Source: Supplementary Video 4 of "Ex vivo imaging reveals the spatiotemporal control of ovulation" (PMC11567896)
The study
The authors isolate antral follicles (300–500 µm across when dissected) from the ovaries of 23–28-day-old mice, culture them on a membrane, add the hormone hCG (which acts like luteinizing hormone) to trigger ovulation outside the body, and film them live to study how ovulation works.

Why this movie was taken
It is part of the work on the position of the oocyte during ovulation. One isolated follicle from a transgenic mouse carrying the oocyte marker Oct4–GFP is filmed; no drug treatment is mentioned. Green is a 3D surface reconstructed in Imaris from the oocyte signal, so its texture is computed and is not the raw fluorescence. Grey is transmitted light and shows the whole follicle. Single panel. The printed clock (read as hours:minutes, most likely after hCG addition) runs from 00:50 to 16:00, about 10 min per frame. Scale bar 100 µm.

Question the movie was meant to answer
Where is the oocyte in the follicle over time, does it move, and if so when, how fast and in what direction?

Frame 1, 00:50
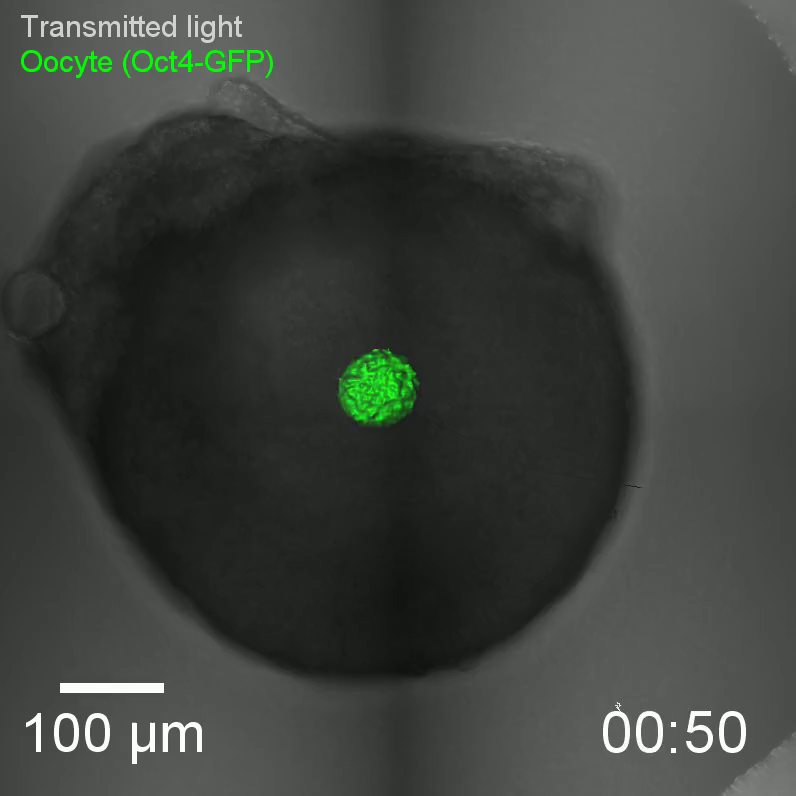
This is a single antral follicle: an oocyte wrapped in cumulus cells, then mural granulosa cells lining a fluid-filled antrum, then a basement membrane and an outer theca containing contractile smooth-muscle-like cells. In the ovary, the LH surge acts mainly on mural granulosa and theca cells. Granulosa cells relay the signal through EGF-like factors, so the oocyte resumes meiosis and the cumulus cells secrete a hyaluronan-rich matrix that loosens and expands the complex. Over about 12 hours in mice, the follicle swells, contracts and ruptures at one site, releasing the egg. Here hCG replaces LH, and tracking the oocyte asks when, how fast and which way it moves, and whether it travels toward the rupture site before release.

At 00:50 the follicle is intact, roughly 520 µm across with a smooth, rounded wall, and scraps of probable ovarian stroma still cling to one side. The Oct4–GFP surface marks a round oocyte about 75 µm wide, projected within about 25 µm of the follicle's centre. Its depth is unknown, so it could still sit near the upper or lower wall. The dense follicle hides the cumulus and antrum. hCG signalling has probably begun, but no rupture is visible yet.

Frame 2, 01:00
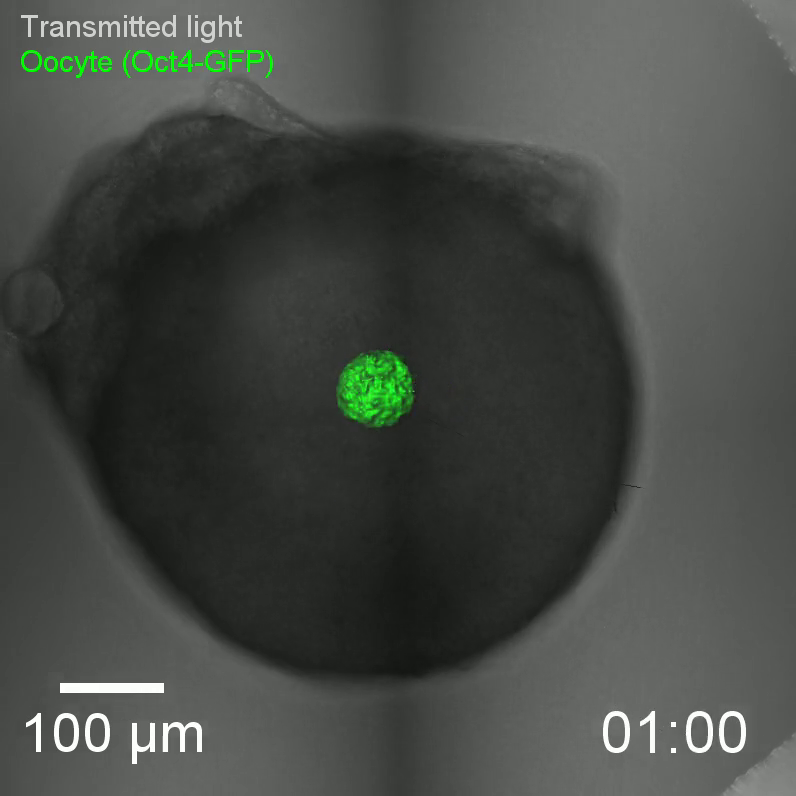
The follicle holds steady over these ten minutes. The Oct4–GFP surface shifts by only about 3 µm, too little to separate real movement from small drift or refitting of the surface, and the follicle wall keeps its outline with no measurable swelling, contraction or rupture. The oocyte therefore shows no directed travel in this projection, although movement in depth would not be seen.

This quiet fits an early phase that is more biochemical than mechanical. In other mouse work, the first hour or so of LH or hCG signalling raises cAMP in mural granulosa cells, begins to induce EGF-like factors and lowers the cGMP that holds the oocyte in meiotic arrest; substantial cumulus matrix builds up only hours later. The cumulus cells are probably still compact and holding the oocyte in place, but neither they nor the meiotic state can be seen here.

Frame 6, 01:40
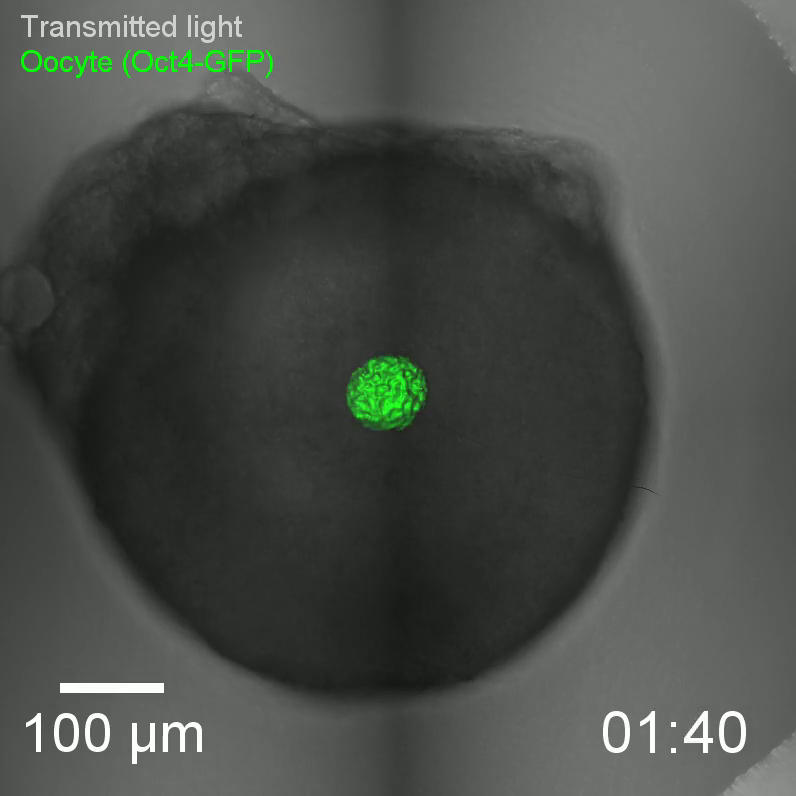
The follicle has begun to swell, so the mechanically quiet phase is giving way to expansion. Its dark body widens from about 525 to 555 µm, with most of the gain after 01:20. The wall moves outward on several sides, carrying the attached tissue with it, which argues against simple drift. If depth grew equally, this 5–6% would mean roughly 15–20% more volume, but some flattening onto the membrane is possible.

Water is probably entering from the medium. The same study links follicle expansion to hyaluronan secretion, whose hydrated, charged matrix draws in fluid. At this early time, that matrix may only be starting to form, and other osmotic or permeability changes could contribute.

The oocyte shifts about 12 µm in total, perhaps 9 µm relative to the follicle's centre, while keeping its size. It probably moves passively as the tissue around it stretches unevenly. It remains near the projected centre, with no clear travel toward the wall.

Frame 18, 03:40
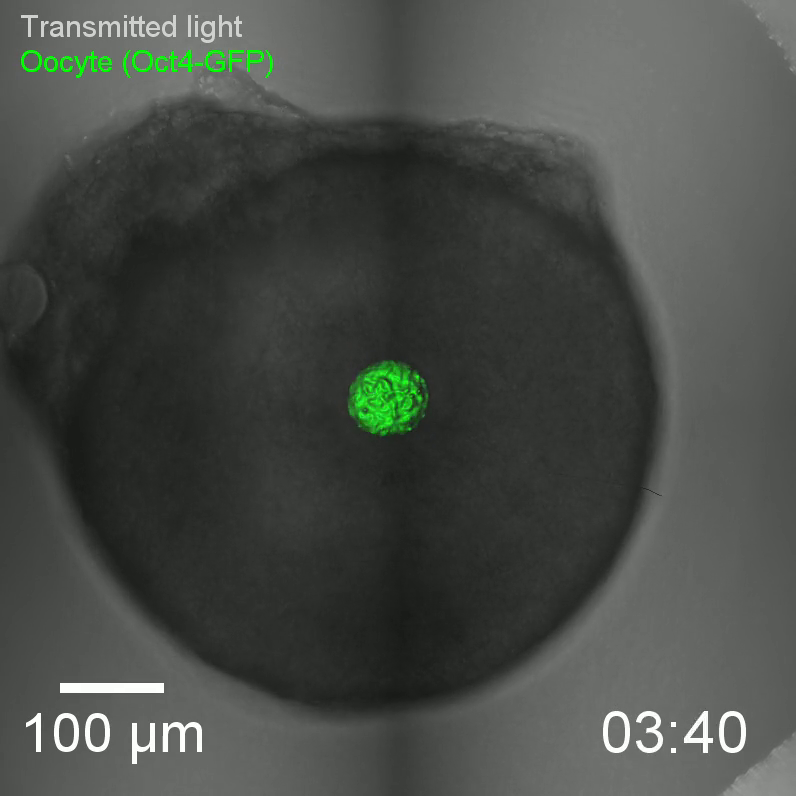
The follicle swells a little further and then almost pauses. Its dark body widens from about 550 to 570 µm in two hours, and nearly all of that gain comes by about 02:20; over the next 80 minutes most of the free wall stays within a few micrometres. The wall remains continuous and has moved outward mainly on the side opposite the attached tissue, which may restrain its own side.

The pause could mean that an initial osmotic adjustment to culture is ending, or that the stretched theca and basement membrane resist further fluid entry. It need not mean that signalling has stopped: in other mouse follicles ovulating ex vivo, pressure inside the antrum rises in the first four hours of hCG and depends on hyaluronan (PMC12744267). Matrix is therefore probably building up here too, though it cannot be seen.

The Oct4–GFP oocyte stays about 75 µm wide, so the extra volume lies outside it. It ends only about 6 µm from where it began, most simply carried or left behind by uneven stretching; it shows no directed travel in this projection.

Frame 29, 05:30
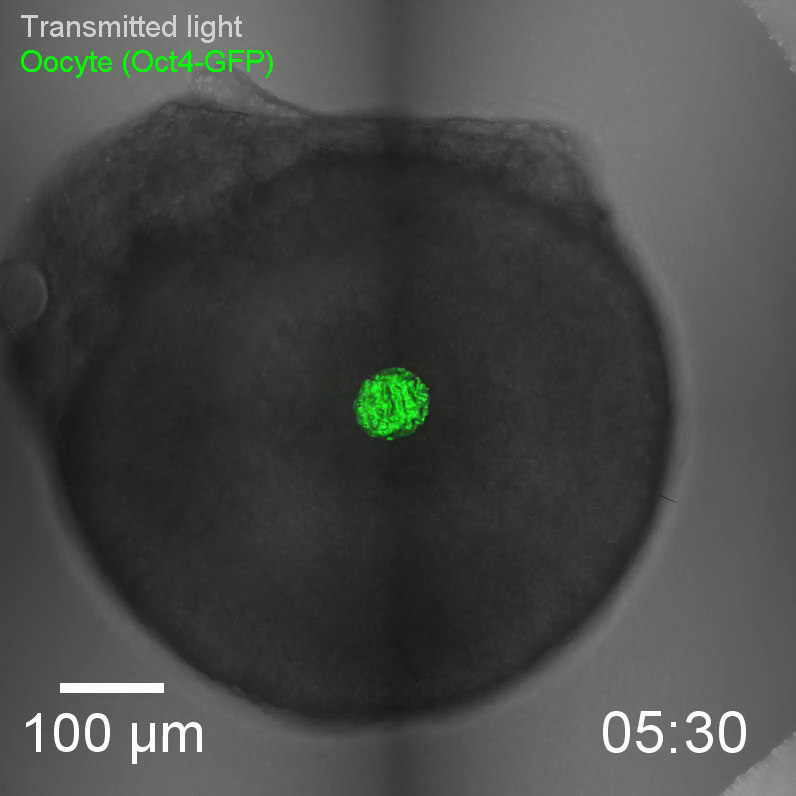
The follicle resumes swelling after its near-pause, and its wall is stretching rather than contracting or tearing. Its dark body widens gradually from about 570 to 590 µm, most clearly after 04:00, with no clear jump or reversal. A fine fibre on the free wall rides outward with it, while the side under the attached tissue barely moves. This renewed growth weakens the idea that a brief osmotic adjustment to culture explains the swelling, or that the wall had reached its limit.

In mouse cumulus complexes, hyaluronan is being actively made and cross-linked at this stage, so hydrated matrix is a likely driver here, though neither it nor cumulus expansion is visible. The theca and basement membrane must be yielding, perhaps with some remodelling.

The Oct4–GFP oocyte shifts about 7 µm toward the expanding side, but only 2–3 µm relative to the follicle's moving centre. It is probably being carried by its surroundings, with no independent travel toward the wall in this projection.

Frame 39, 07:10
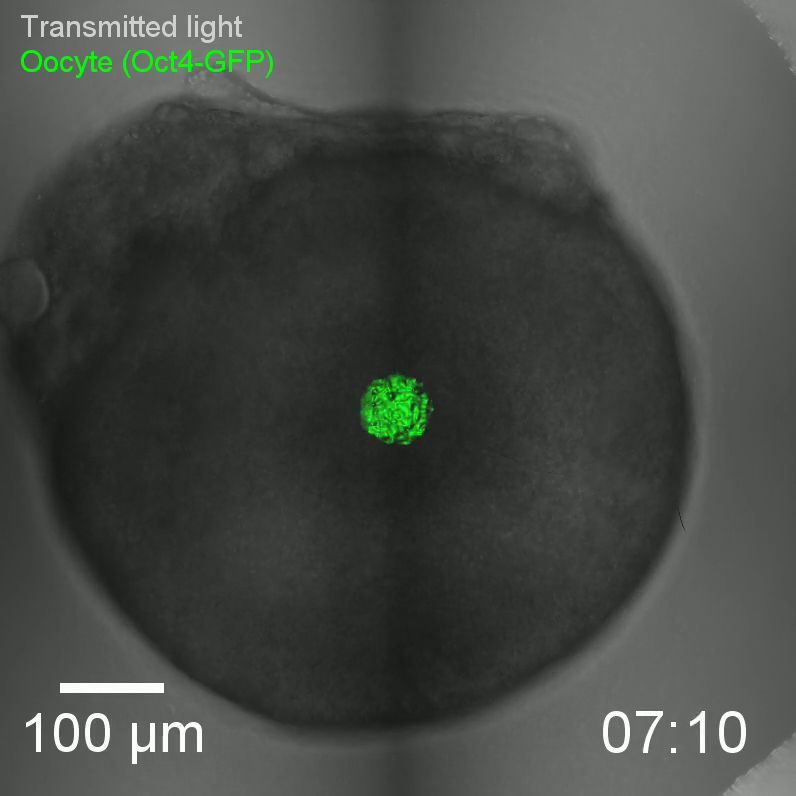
The follicle is still taking up fluid, and its expansion is picking up on the free side. The body widens from about 590 to 615 µm, and most of that gain comes after 06:20. The free wall bulges outward by about 20 µm while the side under the attached tissue barely moves, so the outline is becoming less round. That tissue probably tethers its own side, though the free wall may also be more compliant. In mice, hyaluronan matrix is accumulating at this stage, so osmotic swelling by this matrix remains the likeliest driver.

The interior turns paler in two places: beneath the bulging wall, where the texture is grainier, and in a second patch about a quarter-turn around the free side. Wall thinning is one explanation; in other mouse follicles ex vivo the wall thins broadly between 4 and 11 hours of hCG (PMC12744267). Loosening granulosa or a changed optical path could also do it. With two pale patches and a continuous wall, paleness alone does not yet mark a rupture site.

The Oct4–GFP oocyte shifts about 6 µm toward the expanding side, almost matching the follicle's centre, and lags well behind the advancing wall. Its computed surface has narrowed by about 8% since the start, which probably reflects dimmer or more scattered signal, or a change in depth, rather than a shrinking cell.

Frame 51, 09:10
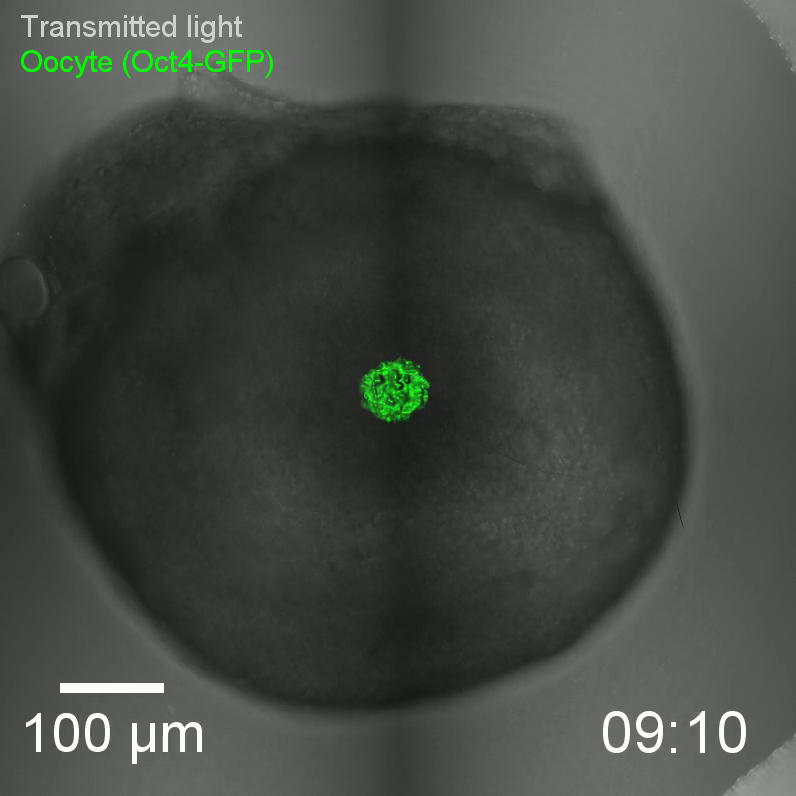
The follicle's long expansion has stalled, and its wall is starting to draw in unevenly. Until about 08:10 its size and shape barely change. Much of the free wall then retreats by about 10–25 µm, most where part of the outline flattens beside a blunt corner, and the body narrows from about 615 to 600 µm or slightly less. Smooth-muscle-like cells in the outer theca are probably beginning to contract; in this study, contraction follows expansion. Slow fluid loss, or tilting and a change in depth, could also contribute, since the side under the attached tissue shifts outward slightly. No break or outflow is visible.

The Oct4–GFP oocyte moves about 19 µm toward the attached tissue, nearly all after 08:10 and fastest in the last 20 minutes. The follicle's projected centre shifts similarly, so the oocyte is probably carried along. Its computed surface is now only about 65 µm wide, most likely because less of its signal is recovered.

Both pale patches brighten at first, and grainy, cell-sized texture strengthens under the free wall. After about 08:40 they part company: the patch nearer the blunt corner keeps brightening while the other starts to fade. This favours loosening granulosa or thinning tissue near the corner, though optical changes remain possible.

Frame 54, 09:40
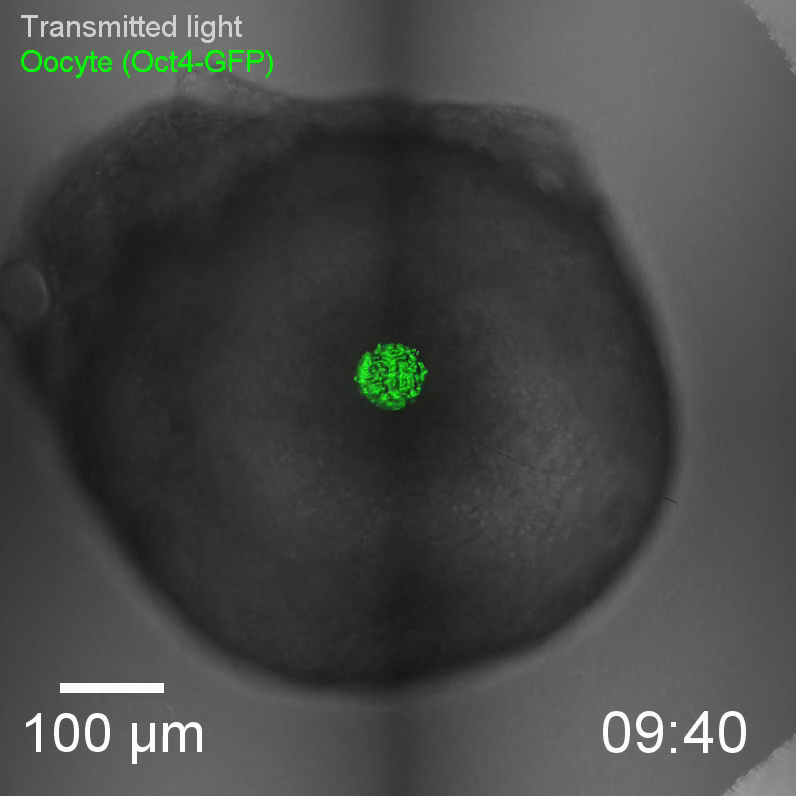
The follicle is now shrinking from both sides, which strengthens the case that its outer wall has begun to contract. The dark body narrows from about 605 to 580 µm in 30 minutes, faster than before 09:10. The free wall retreats another 15–20 µm, and a neighbouring stretch of wall moves inward from the other side, so simple drift cannot explain the change. The blunt corner also smooths into a rounded outline, as if tension is spreading more evenly through the wall. Smooth-muscle-like theca cells are the probable source. With no visible outflow, the fluid may be seeping out or the follicle may be thickening in depth.

The Oct4–GFP oocyte moves about 15 µm toward the attached tissue at a fairly steady pace of roughly 5 µm per 10 minutes. The follicle's projected centre moves similarly, leaving only a few micrometres of relative shift. The oocyte is therefore still carried with its surroundings. The main pale, grainy region persists beneath a continuous wall while the second patch fades further; no rupture is visible.

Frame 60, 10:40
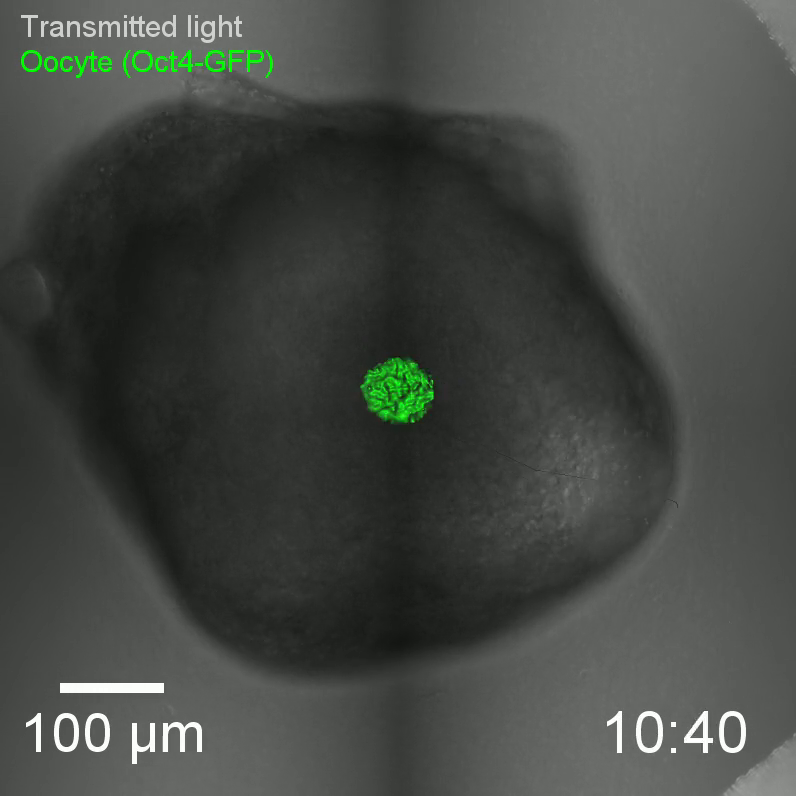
The follicle's contraction has become directional: its flanks pull in while one corner, over the pale, grainy region, holds and then pushes out. The walls beside this corner and across the follicle draw in by roughly 15–25 µm each. The corner retreats slightly until about 10:20, then advances again, leaving a blunt point. Theca smooth-muscle-like cells are probably squeezing harder around the flanks than at this corner; in mice such cells are reported to be concentrated on the side that does not rupture (PMC11500180). A thinner or more compliant corner would also yield to the internal pressure. Tilting could exaggerate the shape.

The pale region becomes more concentrated and moves toward the corner, while the second pale patch on the free side has faded. This strengthens the case for local thinning and makes the corner a candidate rupture site, but the wall remains continuous.

The Oct4–GFP oocyte drifts about 8 µm toward the attached tissue until 10:10, then reverses and moves about 25 µm, largely toward the bulging side and mostly in the last 10 minutes. This exceeds the shift of the projected centre, but the oocyte remains nearly 300 µm from the corner. Pressure-driven tissue flow probably carries it.

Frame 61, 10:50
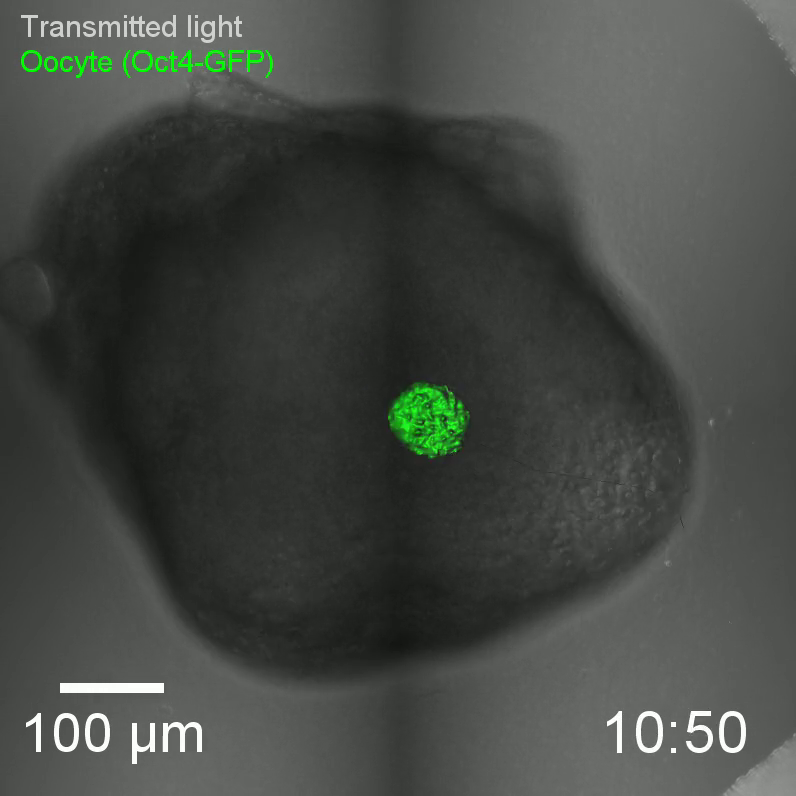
The follicle's contents are now surging toward the bulging corner, and the oocyte moves with them. The Oct4–GFP oocyte travels about 40 µm in ten minutes, the largest step so far, broadly toward the corner. The corner itself advances only about 15 µm, so the oocyte gains on the wall, although its centre is still roughly 270 µm away. This outpaces the displacement of the outline, so the oocyte is no longer simply riding with the follicle's projected centre.

The pale, cell-textured region spreads some 30 µm toward the corner and its cells now lie close behind the wall. This coordinated flow fits contracting theca squeezing the interior toward a compliant wall. New specks lie just outside the corner and might be leaked material. In a dextran-filled follicle from this study, fluid leaked through the future rupture site about 25 minutes before any cells emerged, and the cavity had already shifted toward that site. A similar fluid leak may have begun here, but clear fluid would be invisible; the wall still looks continuous and no cell mass has come out.

The oocyte surface is about 11% wider, back to its starting width of 75 µm, more likely because its signal is clearer or its depth has changed than from growth.

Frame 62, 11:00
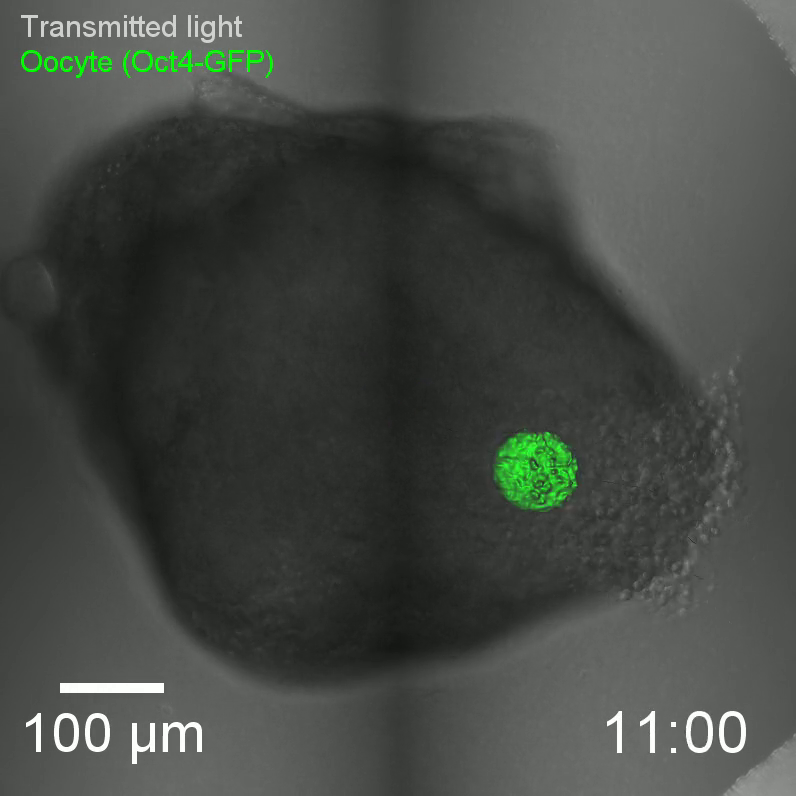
The follicle has ruptured at the bulging corner, confirming the candidate site. Between 10:50 and 11:00 its smooth wall gives way to a ragged front of loose, rounded cells, which spill about 40 µm past the former edge across a mouth roughly 200 µm wide. These are probably granulosa cells, perhaps with some cumulus cells, leaving as a cohesive mass rather than scattering, which suggests that residual contacts or sticky matrix hold them together.

The Oct4–GFP oocyte moves about 110 µm toward the opening, nearly three times its previous step and averaging 11 µm per minute. It remains inside, with its centre still some 185 µm behind the leading cells, and stays round. Its surge began before the visible break, so pressure was probably already driving flow, and the opening then removed the main resistance. The other walls draw in only slightly, so stored tension and pressure, as well as continuing theca contraction, may power the flow. In other work, proteolysis thins the wall before rupture; that cannot be seen here.

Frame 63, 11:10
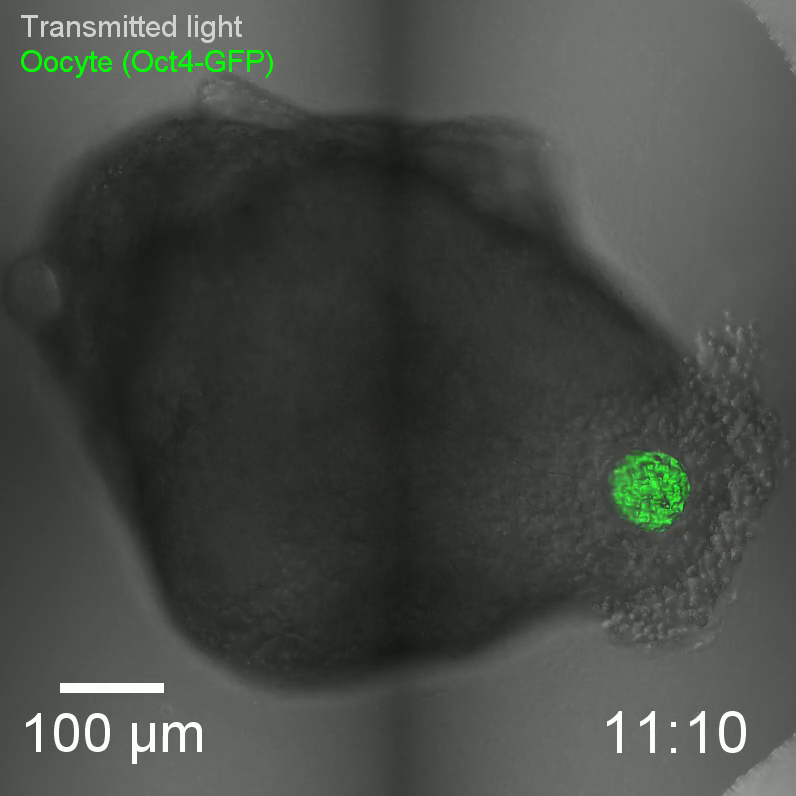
The follicle is now emptying through its rupture site, and the oocyte has reached the mouth. The Oct4–GFP oocyte advances another 110 µm or so, again about 11 µm per minute, until its centre lies roughly level with the torn edges of the wall. It keeps its round shape, so the opening, now roughly 250 µm wide, does not visibly squeeze it. Cells still surround it and lead by some 130 µm, so release is under way but not complete.

The leading cells advance only about 40 µm while fanning sideways, so the oocyte gains on them. Unconfined material probably slows as it spreads, while the stream behind remains channelled by the wall. Cell-sized texture now extends behind the oocyte, suggesting that deeper granulosa or cumulus cells are flowing too.

The far wall draws in only slightly, and the flank below the mouth becomes concave. Continued theca contraction and elastic recoil could both sustain this flow; the movie cannot separate them.

